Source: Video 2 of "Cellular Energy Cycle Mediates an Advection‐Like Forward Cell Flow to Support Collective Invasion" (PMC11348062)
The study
The authors embed spheroids of MDA-MB-231 human breast cancer cells in 3D collagen, where they invade as multicellular strands, and use imaging and modelling to ask how the cell cycle, cellular energy and migration are related.

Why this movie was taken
It is an example of the time-lapse recordings used to locate cell divisions along strands. The cells express the cell cycle indicator CycleTrak (Fucci-Orange-G1 plus H2B-eGFP, a nuclear label): white nuclei are G0/G1, cyan nuclei are S/G2/M. Fluorescence is overlaid on bright-field (grey). Single panel, no drug treatment stated. Confocal time-lapse; by the general methods, one frame every 20 min, with fluorescence shown as a projection of a Z-stack. The printed clock runs from 0 to 840 min. Scale bar 100 µm. Red circles are annotations added by the authors to mark some of the identifiable divisions.

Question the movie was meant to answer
Where along the invading strands, relative to the strand tip, do cells divide?

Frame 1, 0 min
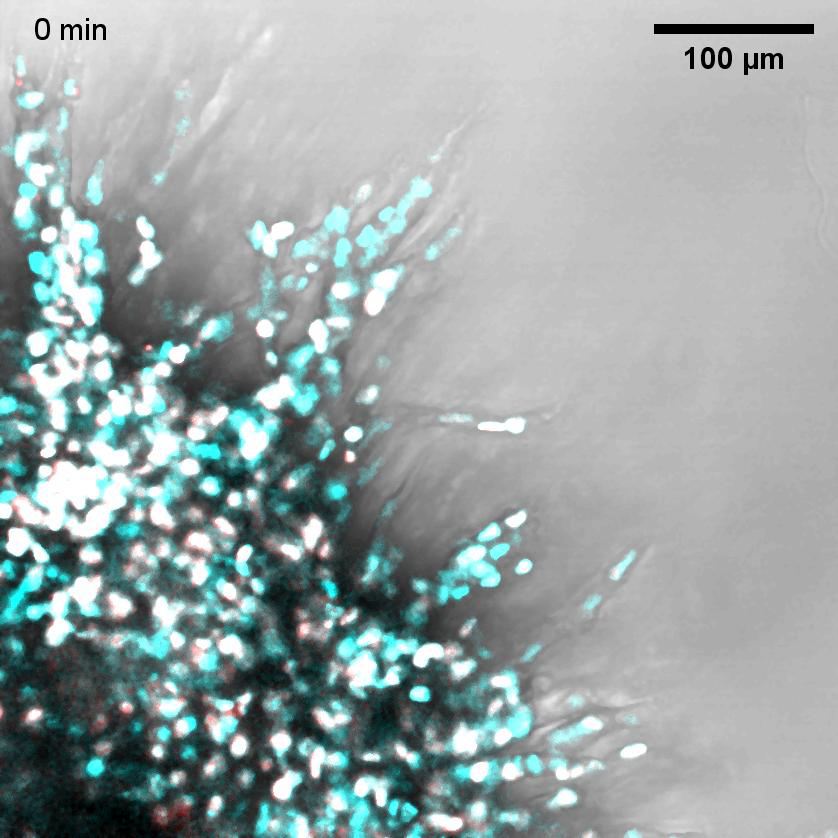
This is a tumour spheroid that is already invading: MDA-MB-231 cells have left the dense core and moved into the collagen as several multicellular strands, plus a few thin files of one or two cells. From other work, these mesenchymal-like cells invade by pulling on collagen fibres and cutting them with surface proteases. The leading cell opens a track that followers can use, which costs energy. Division also needs energy, and the matrix resists it: in earlier 3D collagen work most MDA-MB-231 cells rounded to divide, but over a quarter stayed elongated (PMC4872764). The experiment therefore asks where along a strand cells divide.

Every nucleus carries H2B-eGFP, while the Fucci-Orange reporter builds up in G0/G1 and is degraded as cells enter S phase. A newborn daughter may therefore read as S/G2/M until the reporter reaccumulates.

At this moment both states are mixed through core and strands. S/G2/M nuclei dominate the outer part of the long upper strand, including its foremost nucleus, whereas a G0/G1 nucleus leads the thin file below it, so being at the front does not demand one phase. Many strand nuclei are elongated along the invasion axis, and slender protrusions extend ahead of them. The core looks rich in G0/G1 cells, but overlapping nuclei in the projection make proportions there unreliable. No division is identifiable yet.

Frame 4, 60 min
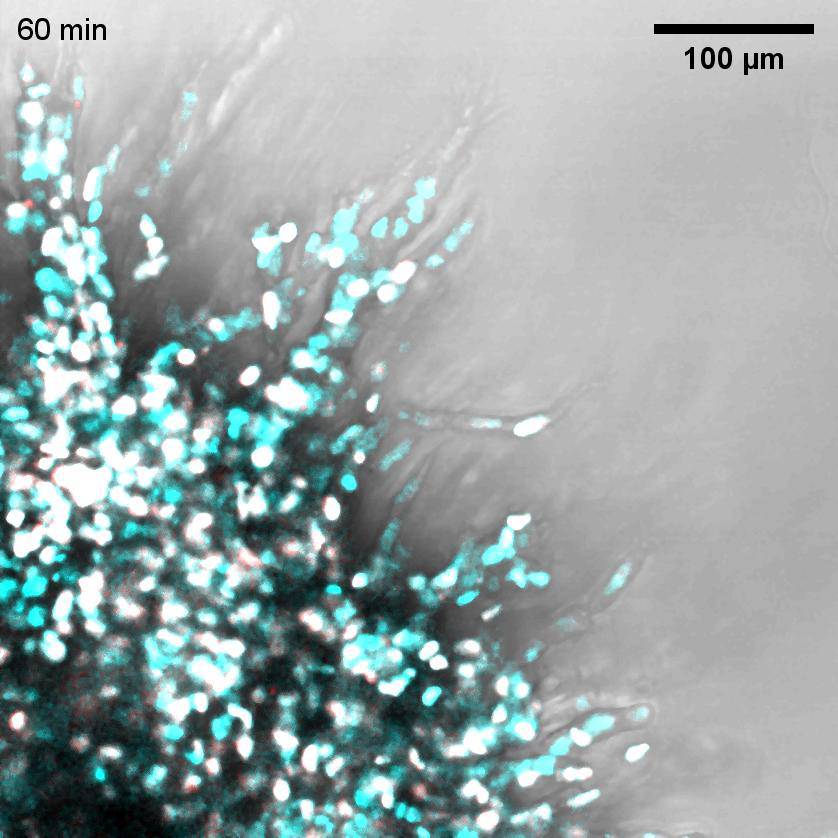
The strands are advancing unevenly: individual cells move at their own pace within them. The clearest migrants are in the thin file, whose G0/G1 front has gone forward roughly 16 µm in the hour, with the nucleus behind keeping pace, and a fine protrusion now reaches well ahead. That front is probably two partly overlapping nuclei rather than one: at 20 and 40 min its foremost part is fainter and grainier than the bright part behind it. Its outline becomes shorter and plumper by 60 min, which could simply mean that the two overlap more, so it says little about squeezing.

Other fronts stall. The foremost S/G2/M nucleus of the upper strand has barely shifted although protrusions still extend beyond it. Cells at the tip of the middle strand mainly change neighbours, and the S/G2/M leader of the file below it has slipped back slightly. This halting movement could reflect matrix resistance or adhesion cycles; a few cells cannot tie it to cycle phase. I see no clear division in the strands; the crowded core hides any there.

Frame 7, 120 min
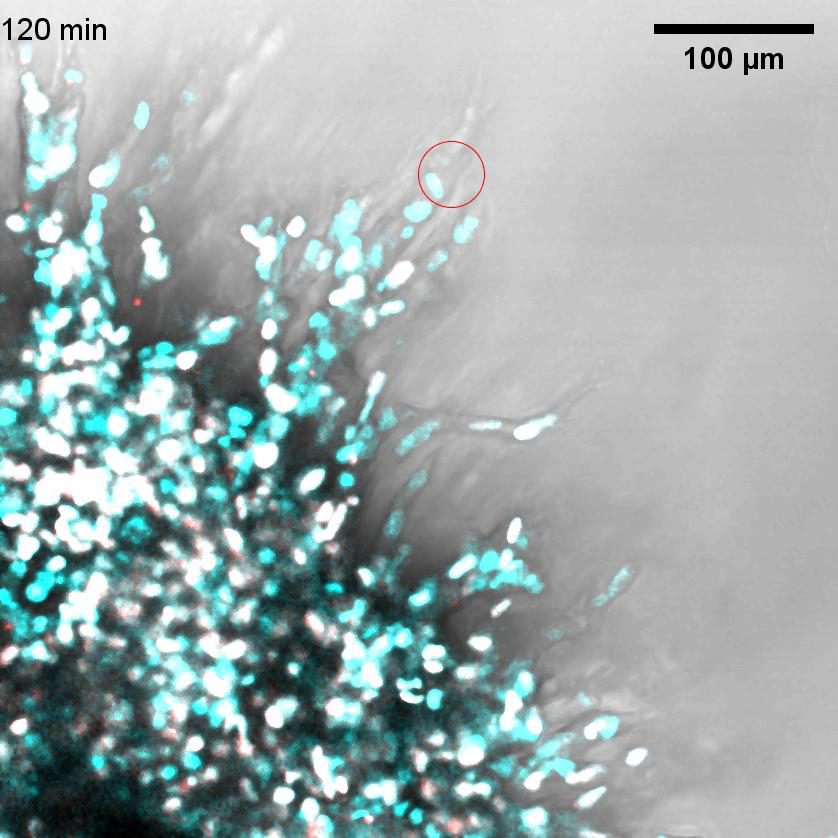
The first marked division site is at the very front of an invading strand. The authors' circle appears at 100 min around the upper strand's foremost S/G2/M cell, in the reporter state expected of a cell nearing mitosis. Its nucleus was slightly lobed and is now a compact oval, while the nuclei behind it rearrange. I cannot yet see condensed plates or two separating chromatin masses, so this is a candidate division. If this cell divides, leading a strand does not exclude mitosis; its earlier stall could be preparation for rounding, but that is a guess.

Elsewhere movement comes in stops and starts. The front of the thin file gains only about 4 µm in the hour. Its outline lengthens again because the fainter front nucleus slides forward off the bright G0/G1 nucleus it overlaps, so the plump shape at 60 min was mainly overlap. Near the left-hand strands, an S/G2/M cell appears to have moved outward by about 30 µm, so S/G2/M cells can migrate actively.

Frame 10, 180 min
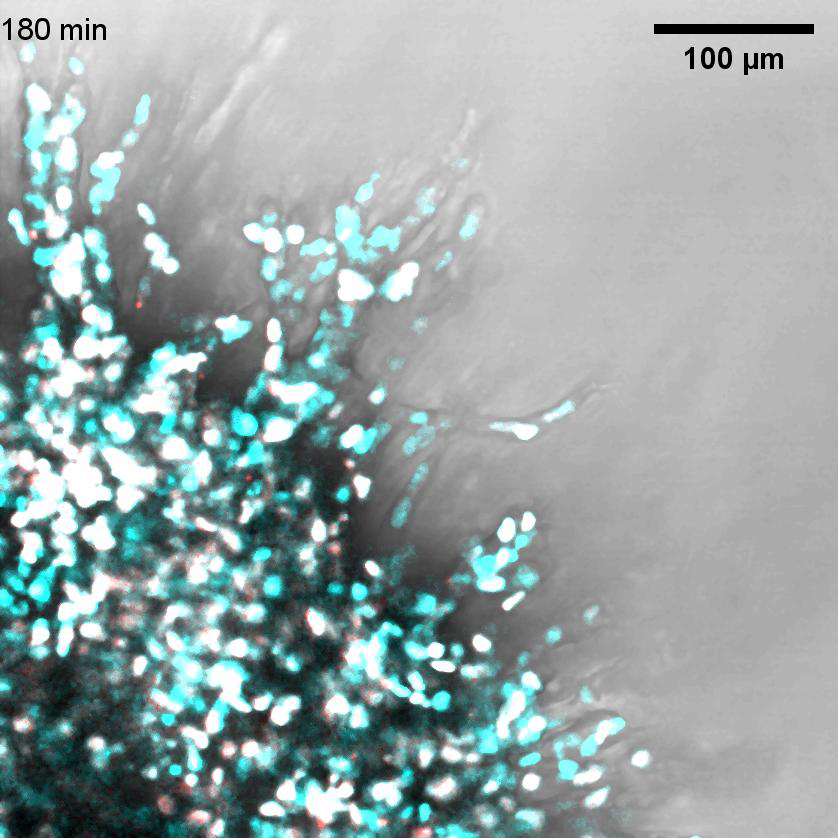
The leading end of the upper strand now gives good evidence of a division. At 140 min the oval S/G2/M nucleus has gone, and two small, compact H2B-positive bodies lie about 20 µm apart along the strand, one where the oval lay and one farther forward, as expected of chromatin in late anaphase or telophase. By 180 min a small S/G2/M-reading nucleus remains near the tip and a fainter one lies farther back. These may be the daughters decondensing, though the rear one mixes with neighbours, and 20-min sampling caught no plate.

In the thin file, the two overlapping front nuclei have separated by 140 min. The foremost still carries some G1 reporter, less than the G0/G1 nucleus behind it, and the reporter weakens by 180 min while its H2B signal holds. That fits a leader nearing or entering S phase as it advances, and the unequal states argue against fresh sisters. A third nucleus has closed up behind.

The lower file loses its foremost nucleus between 140 and 160 min. The front one now sits about 25 µm back, where a second nucleus already lay, and the cell outline ahead has gone. The leader probably retracted over its neighbour after losing grip on collagen, or it left the imaged depth.

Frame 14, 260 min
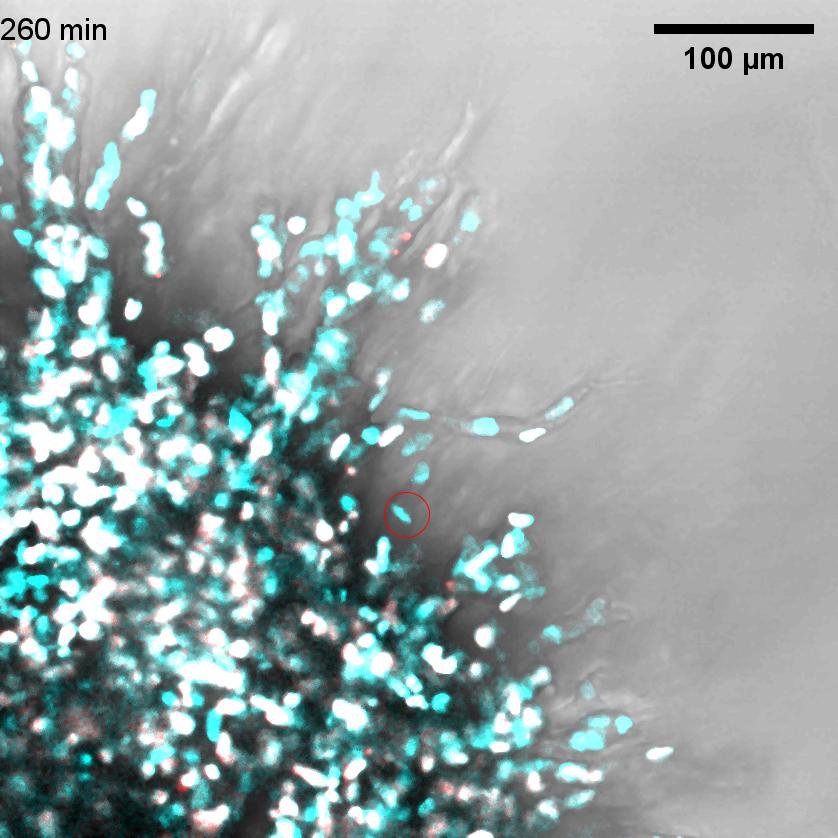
A second marked cell now appears to be in mitosis, this time beside the spheroid edge rather than at a far-reaching tip. In the short side file near the base of the thin file, a long, faint S/G2/M nucleus has become a small, bright H2B bar lying across the file. That fits chromosomes condensed on a metaphase plate, which would point the spindle along the track. Two daughter masses are not yet visible. The cell sits over 100 µm behind the thin file's leader, though it may lie near the end of its own short file.

In the thin file, the leader has hardly moved and its G1 reporter is still fading, while an S/G2/M follower has travelled about 40 µm outward along the same path. Probably the opened track eases its passage while the front still meets intact collagen. G0/G1 cells also advance: one in the upper strand appears to have moved roughly 25 µm outward, so both reporter states remain motile.

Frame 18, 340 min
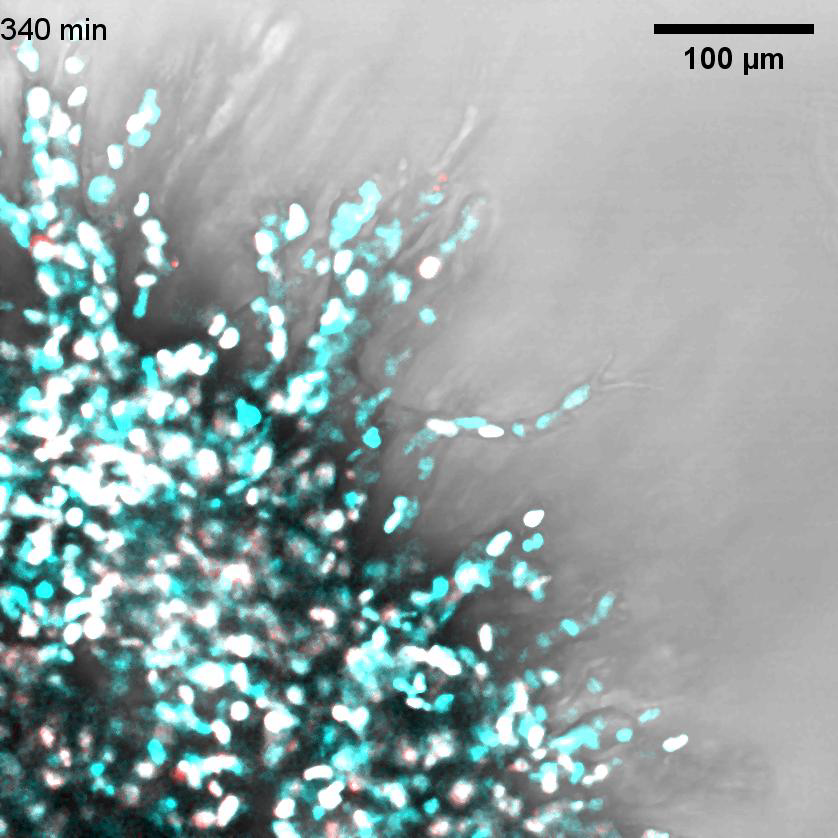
The marked cell beside the spheroid edge has separated its chromosomes. Its H2B bar persists through 280 min, and at 300 min two small, fainter bodies lie about 15 µm apart, on either side of where the bar was and along the short file, as a spindle perpendicular to the plate would leave them. The plate therefore held for at least 20 min before anaphase. Both bodies stay near the site at 320 min; by 340 min a G0/G1 neighbour, which moves about 20 to 25 µm outward from the core side, partly covers them. That nucleus is probably not a daughter.

The thin file keeps moving without a fixed order. Its leader gains only about 12 µm and its G1 reporter is now weak, while the G0/G1 nucleus behind it falls back roughly 25 µm. An S/G2/M follower seems to pass that nucleus, and a G0/G1 cell from the base moves up by about 30 µm. The opened track thus seems to permit traffic both ways, in both reporter states. Two small S/G2/M nuclei now trail the leader; they could be sisters or separate squeezed cells, and I see no mitotic figure that decides it.

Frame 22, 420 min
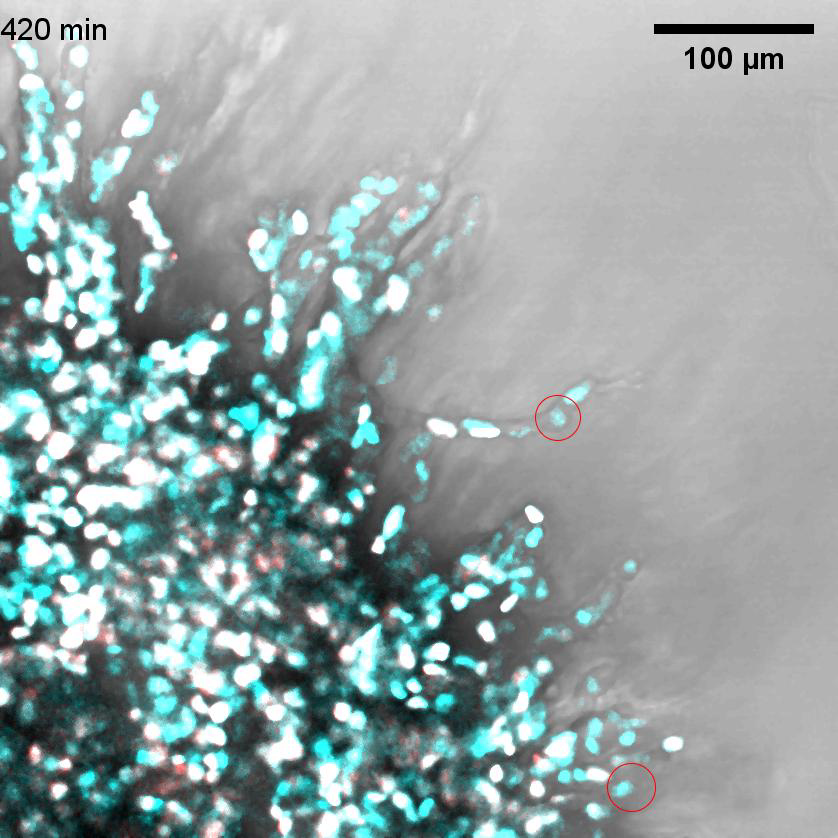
Two more marked candidate divisions sit near invading fronts, but behind the leaders. In the thin file, the S/G2/M cell directly behind the leader first moved up about 8 µm; its nucleus is now small and rounded inside a rounded cell outline, about 20 µm behind the leader's. It is probably entering mitosis in the opened track. The leader's G1 reporter has by now faded almost to the level of a clear S/G2/M nucleus, so it has probably entered S phase within the last few hours; it keeps its protrusions forward but gains almost nothing. I see neither a plate nor paired chromatin masses in the follower. If it does divide, my suggestion that this cell was one of two fresh sisters becomes unlikely.

The second, newly marked at 420 min, is a compact S/G2/M nucleus in the lowest strand, about 40 µm from the stationary G0/G1 cell at its front.

Other cells keep migrating. In the lower file, an S/G2/M nucleus separates from those around it and advances by about 28 µm, so the file regains its front; this may be the cell that had slipped back, but I cannot prove its identity. A G0/G1 cell in the upper strand appears to move about 25 µm back toward the core. Direction therefore still does not follow reporter state simply.

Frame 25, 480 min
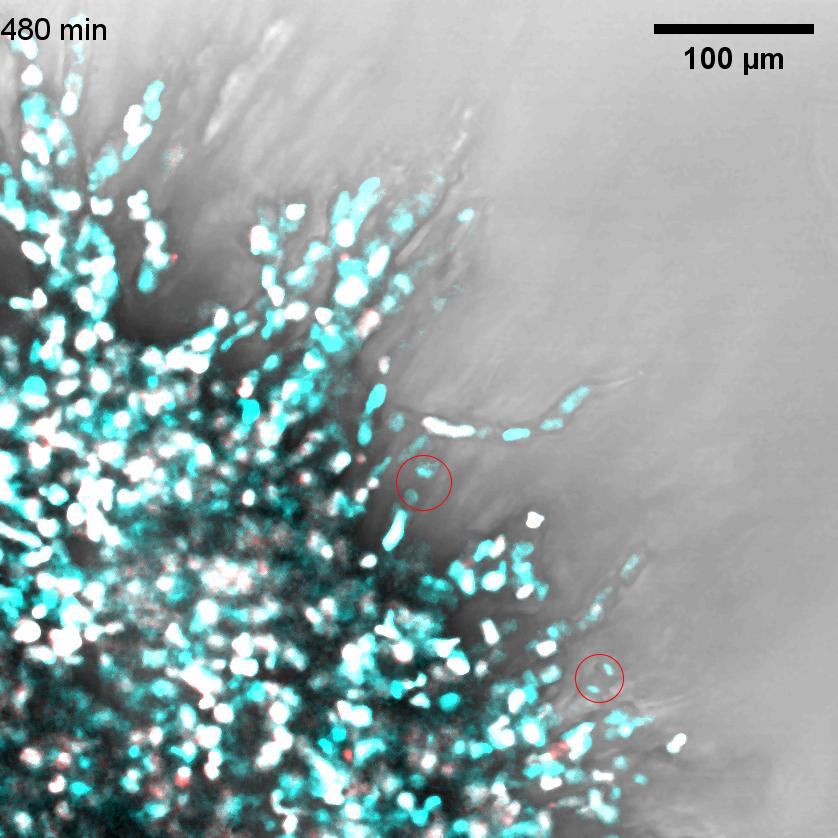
Several strand cells reach chromosome separation within this hour. In the thin file, the rounded S/G2/M cell directly behind the leader gives two small, compact bodies about 10 µm apart along the track at 440 min, probably anaphase or telophase; the front one then merges with the leader's outline while the rear one lengthens behind it. In the short side file, near the earlier division, the H2B signal forms a compact bar at 440 and 460 min. At 480 min two bodies lie about 18 µm apart along the file, as after anaphase, though they differ in brightness and a faint neighbour beside the plate could be one of them. Nearer the lower invading edge, another bar at 460 min becomes two bodies about 15 µm apart, roughly perpendicular to it. The marked cell in the lowest strand also resolves into a close pair at 460 min, supporting division behind its still stationary G0/G1 front cell.

The thin file's traffic continues around its division: a bright S/G2/M follower passes the G0/G1 nucleus beside it, gaining about 25 µm between 440 and 460 min. The leaders of the thin and lower files barely advance, although nearby cells divide, so I cannot link the stalls to mitosis.

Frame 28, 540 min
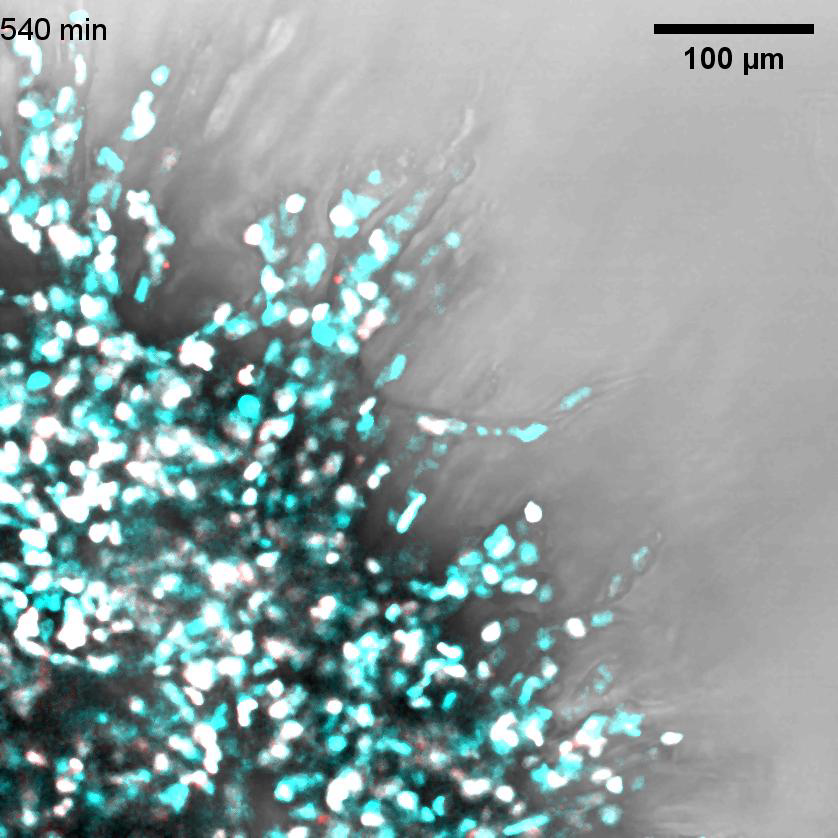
The divisions of the last hour are passing into mitotic exit, and no new marked division or clear mitotic figure appears. Near the lower edge, the two small H2B bodies have become broader, fainter nuclei that remain near the division site, as expected when chromatin decondenses. They still read as S/G2/M an hour later, which fits delayed return of the G1 reporter. The daughters in the short side file are harder to identify, while the large nucleus behind them advances about 14 µm into their space.

Traffic continues both ways. At the base of the lower file, a G0/G1 cell appears to jump about 20 µm outward, mostly in the first 20 min, then nearly stops. An outlying S/G2/M nucleus in the upper strand moves back about 18 µm.

In the thin file, the leader gains little, and the rear daughter of the 440 min pair is no longer resolved at 500 min, where the bright S/G2/M follower has moved up. A gap of nearly 30 µm opens behind the leader. Small bodies that appear behind that follower from 520 min could include the displaced daughter, a squeezed nucleus or fragments.

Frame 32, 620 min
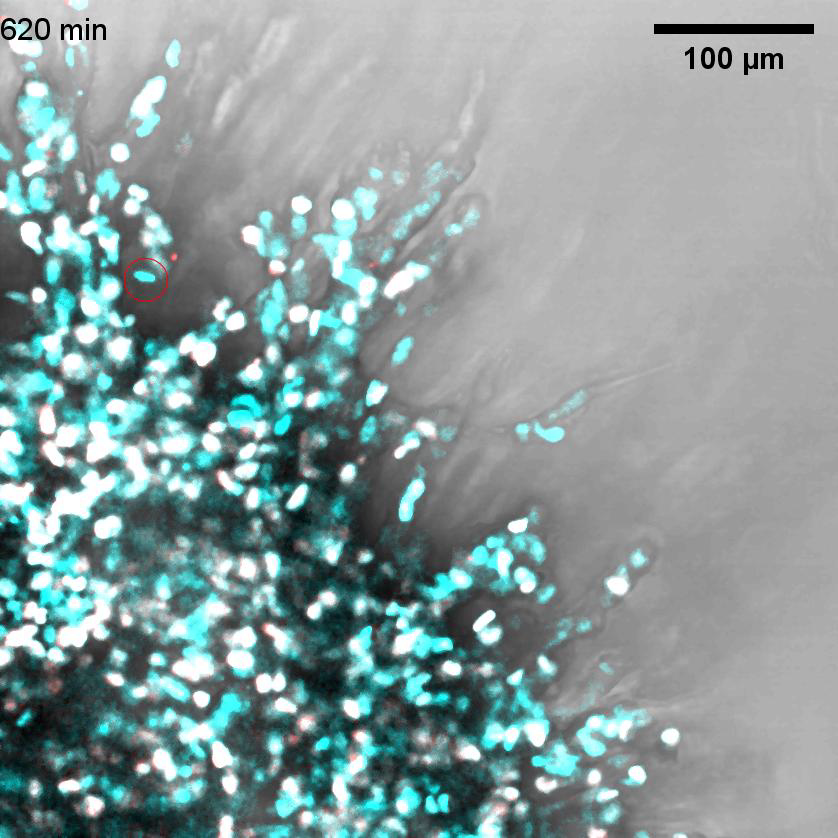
Another cell is entering division, this time near the spheroid edge at the base of the left-hand strands, well behind their fronts. Its S/G2/M nucleus shortens and thickens by 580 min, becomes a hollow oval with a dark centre at 600 min, when it is marked, and by 620 min is a bright H2B bar lying across its short file. This sequence fits condensation, a prometaphase chromosome ring and then a metaphase plate; I see no separated chromatin yet. In the outer core, a large, rounded S/G2/M nucleus resolves at 620 min into two closely spaced curved bodies. This could be early anaphase, but overlap makes it only a candidate.

In the lower file, a G0/G1 cell advances about 35 µm, fastest between 560 and 580 min, then slows behind the stalled S/G2/M leader. An existing track probably eases its passage until the front blocks it.

The thin file's leader also stalls, protrusions still extended, while its follower gains about 13 µm. The small bodies move outward with that follower and appear to merge into one, favouring a squeezed, beaded nucleus over stationary fragments, although daughters remain possible.

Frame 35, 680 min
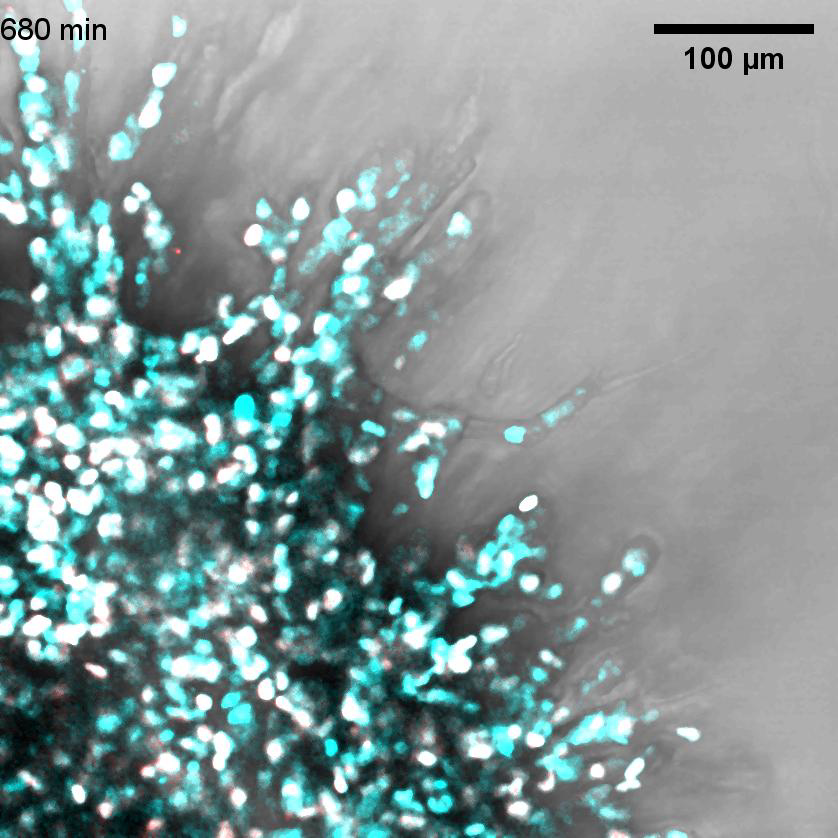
The left-hand strands contain a division well behind their fronts: the marked cell has probably completed anaphase. Its H2B bar gives way by 640 min to two small bodies on either side of the plate's former position, and small, faint S/G2/M-reading bodies remain there at 680 min, probably decondensing daughters. The large outer-core nucleus I offered as early anaphase does not separate; it becomes ring-like, then one compact oval, so folding or overlap explains it better.

Both G0/G1 front cells of the two lower strands advance in bursts. The middle strand's moves about 16 µm, mostly by 640 min. The lowest strand's long-stationary leader gains about 12 µm between 640 and 660 min, and its nucleus then lengthens, perhaps squeezing into matrix. The leading pair between them stays stalled.

In the thin file, the leader again holds while its follower's chromatin seems to gather into the rear body, reopening a gap of roughly 30 µm. This favours a squeezed, beaded nucleus, although overlap at 640 min blurs identity.

